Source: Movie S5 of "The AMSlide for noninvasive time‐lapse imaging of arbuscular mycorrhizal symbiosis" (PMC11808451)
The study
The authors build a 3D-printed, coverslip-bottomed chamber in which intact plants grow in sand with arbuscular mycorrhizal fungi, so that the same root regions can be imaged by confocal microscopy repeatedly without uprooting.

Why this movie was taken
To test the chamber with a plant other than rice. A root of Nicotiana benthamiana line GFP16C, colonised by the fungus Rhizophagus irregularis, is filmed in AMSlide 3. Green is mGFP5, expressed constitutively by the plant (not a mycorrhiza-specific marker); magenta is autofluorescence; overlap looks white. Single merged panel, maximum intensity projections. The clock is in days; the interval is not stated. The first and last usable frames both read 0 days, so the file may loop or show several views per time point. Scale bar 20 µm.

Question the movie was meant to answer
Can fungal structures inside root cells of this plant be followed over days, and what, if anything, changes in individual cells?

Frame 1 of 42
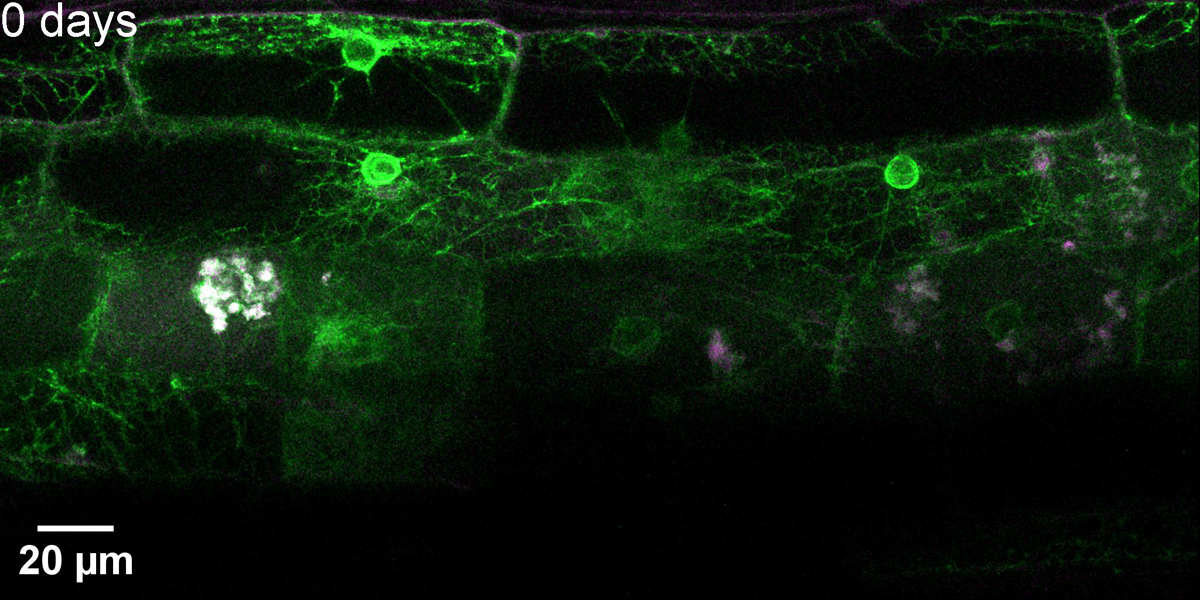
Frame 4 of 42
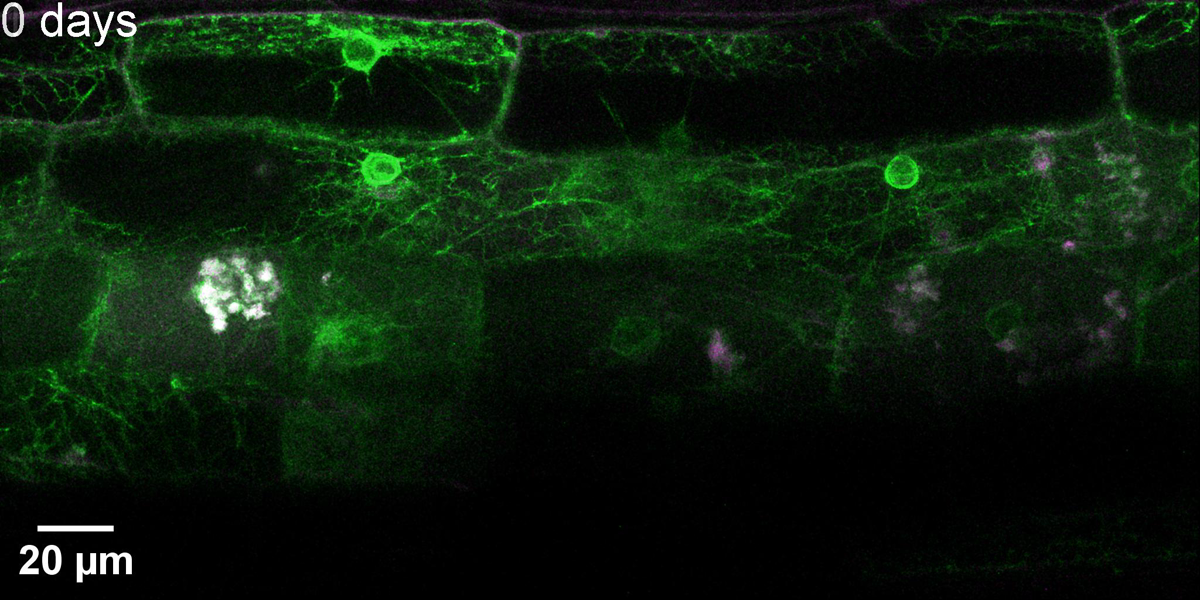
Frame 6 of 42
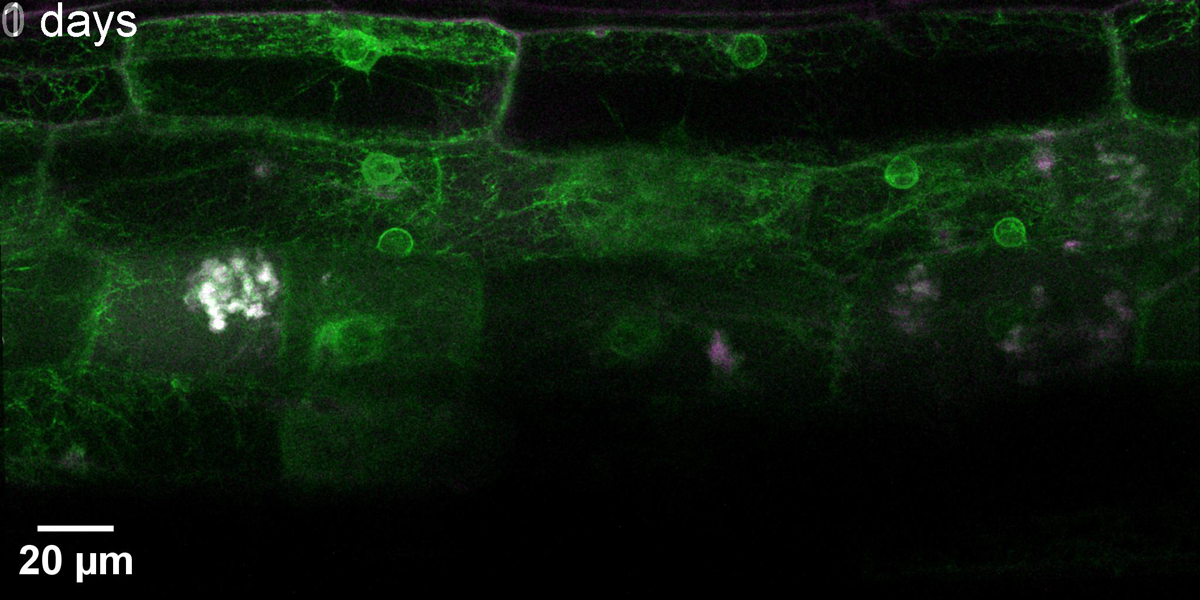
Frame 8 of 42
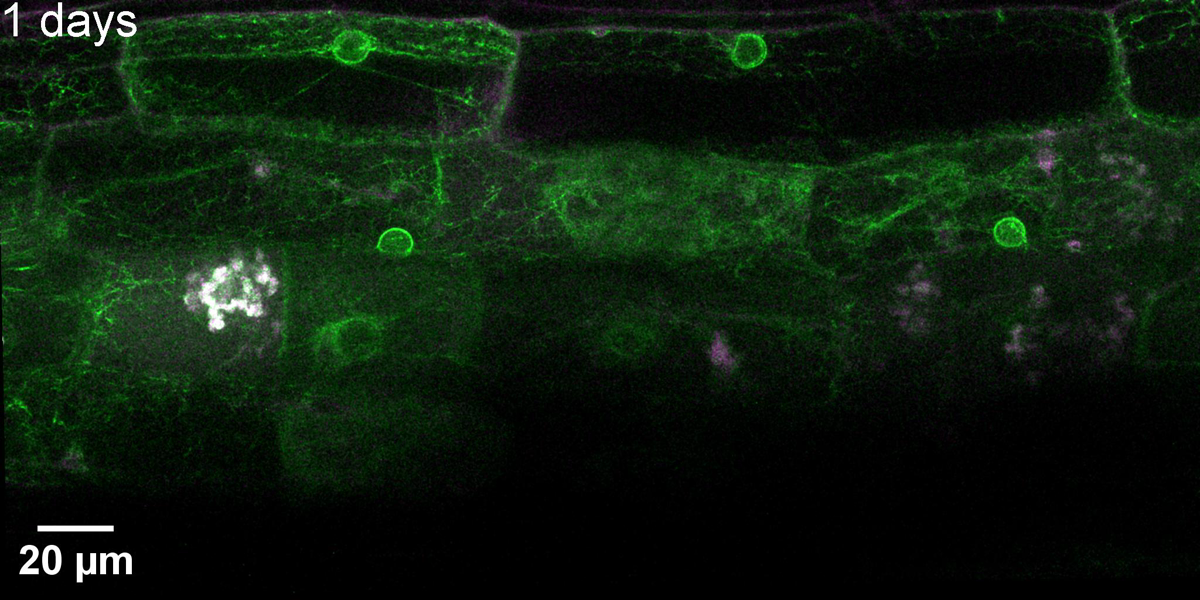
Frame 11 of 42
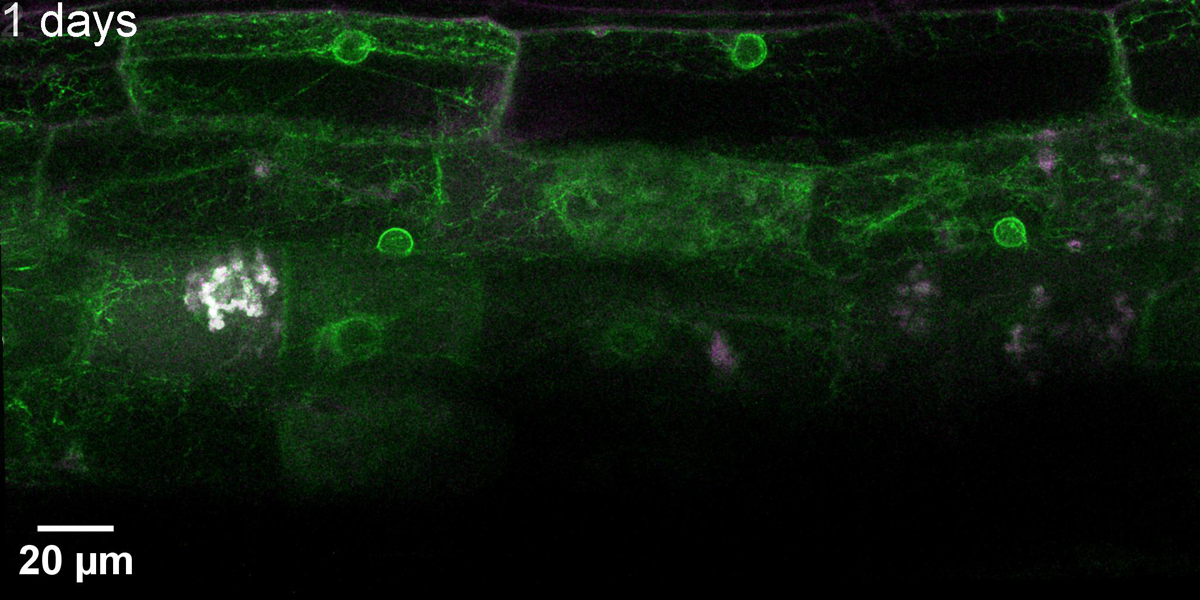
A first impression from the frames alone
An ER-rich body fills most of one cortical cell by day 1 and turns granular by day 2, possibly arbuscule growth. Seen: day 0 shows blurred GFP centred in the cell. On day 1 GFP occupies a broad body with one rounded end and one end flush with a cross-wall; on day 2 the same outline is granular. Notes report a small GFP rise but more than doubled autofluorescence. Established: host ER and cytoplasm proliferate around developing arbuscules. Inference: this may be the growing counterpart to the shrinking cluster. The stable outline over days 1-2 argues against random ER movement, but a plane grazing the cortical ER could also give a filled cell.

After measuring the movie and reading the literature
A fungal feeding structure filling one root cell
In one root cell of a tobacco relative, a mottled body occupied about three quarters of the cell on day 1 and stayed fixed to day 2, most likely a full-grown fungal arbuscule, an event the paper's own movie caption already names.

What would settle this is missing: no optical sections, no fungal marker, no uncolonised root of this line, and the one figure showing this experiment (S5c) could not be displayed. The claim below rests on one cell, one movie and three daily images; all other frames are cross-fades or repeats.

Arbuscules are short-lived, tree-like fungal structures inside root cortical cells. The green protein of line 16c carries ER targeting and retention signals, so it shows host ER, not fungus.

The body is real on days 1 and 2. It has a curved free end at x~540 and a straight end on the cross-wall at x~810. Its mottle persists for a day (r=0.63, null 0.04±0.07), while the ER of both elongated neighbours does not (0.11, 0.12). That is hard to reconcile with drifting cortical ER. But one other cell, right of the cluster, also kept a fixed pattern (0.48, 0.31), so fixity alone does not identify an arbuscule.

Growth from day 0 is less secure. The green floor run lengthens from 120 to 276 px, but floors also rose in neighbours, by as much or more than in two of the body's three thirds. The day 0-1 pattern match (0.26) equals that of the empty part of the cell (0.25); only the middle third stands out (0.37). A change in imaging depth could account for part or all of it.

Two parts of the description fail. The body does not turn granular between days 1 and 2; fine contrast is flat. The doubled autofluorescence belongs to the whole cell: on day 2 it steps at both end walls (1.62, 1.89) but hardly at the body's edge (1.09). Red rises more than green from day 1 to 2, so the late green gain needs no extra GFP. Nothing links the cell to the 'shrinking cluster'.

The best reading is a cell-filling arbuscule (0.75), grown since day 0 (0.6). Rice cells fill within a day in 2 of 3 movies viewed, and the authors give 1-2 days for development and 1-2 for filling.

This is largely in the source paper: the supplement titles the movie 'arbuscule growth and collapse' and lists stage labels. A later rice study quantifies the same life-spans. What is left is the whole-cell haze, seen rising in one cell, and not seen before clumping in the lower cell. It is a lead only.

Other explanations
1. Different depth or z-range, so day 1 reveals a body already full on day 0: about 0.2 as the main cause; a contribution is likely. For: bright cortical ER lies over the cell on day 0; contrast falls and floors rise in neighbours too; the middle third already matches (0.37). Against: on day 0 the right third looks like open ER network with dark gaps, and its match to day 1 does not exceed its null maximum, but overlying ER could cause both.
2. Grazed cortical ER sheet or ordinary ER rearrangement: about 0.1. For: ER is all that the marker shows. Against: r=0.63 over a day versus 0.11-0.12 in the two elongated neighbours; curved edge inside the cell.
3. Autofluorescence spilling into green or display scaling: about 0.05 for the body. It can explain the day 1-2 green gain, but it is nearly uniform across the cell and does not draw the edge at x~540.
4. Early collapse or a stressed host cell: low, about 0.05 by day 2. For: rising whole-cell red, and a growing red patch at the cross-wall of the cells just above (4, 11, 28). Against: outline not shrinking.
The pairing with the 'shrinking cluster' is not supported: 1 body, 1 cluster, different cells, and no link in timing was measured. The cluster's pattern persists (0.56, then 0.69 after a shift of 8 px).

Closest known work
Nearest: PMC11808451 (source, opened): same movie, event class and time scale; it does not describe the ER pattern or the haze. What is left as new is only the whole-cell haze, a lead from 1 cell.
PMC13282384 (passages opened): 56 rice arbuscules imaged every 24 h in AMSlides; on average 75% developed and collapsed within 1-2 days, 10% lasted more than 3 days; late collapse is autofluorescent material. Differs in host and marker.
PMC3464683 (review, passages opened): the arbuscule takes most of the space of the central vacuole; ER and vacuole are reorganised in symbiotic cells. No time-lapse of this host.
PMC5322946 (passages opened): the 16c transgene carries an ER targeting and a retention signal, contrary to its first report; no mycorrhiza.
PMC8312983 (passages opened): betalain reporters in N. benthamiana mycorrhizal roots; not ER.
PMC6156081 (abstract only): blumenols in N. attenuata; a lead, not a test.

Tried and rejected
Brightness as evidence of growth: rejected, neighbours' floors rise as much. Granular transition: contrast falls, then stays flat. Day-2 size from the green floor: runs through the haze. Whole-body day 0-1 match as evidence of a day-0 body: rejected, equal to the empty part of the cell; only the middle third is left. Texture change in the lower cell's red: none measured (0.30, 0.27, 0.28), so its clumping rests on the image. Pattern-persistence positive controls: cluster 0.56, 0.69 and old clump 0.59, 0.44, as best match over small shifts. The green floor does not transfer to the rice membrane marker (7, 10, 4). A check printed nothing and a check stopped part-way; rerun as checks.

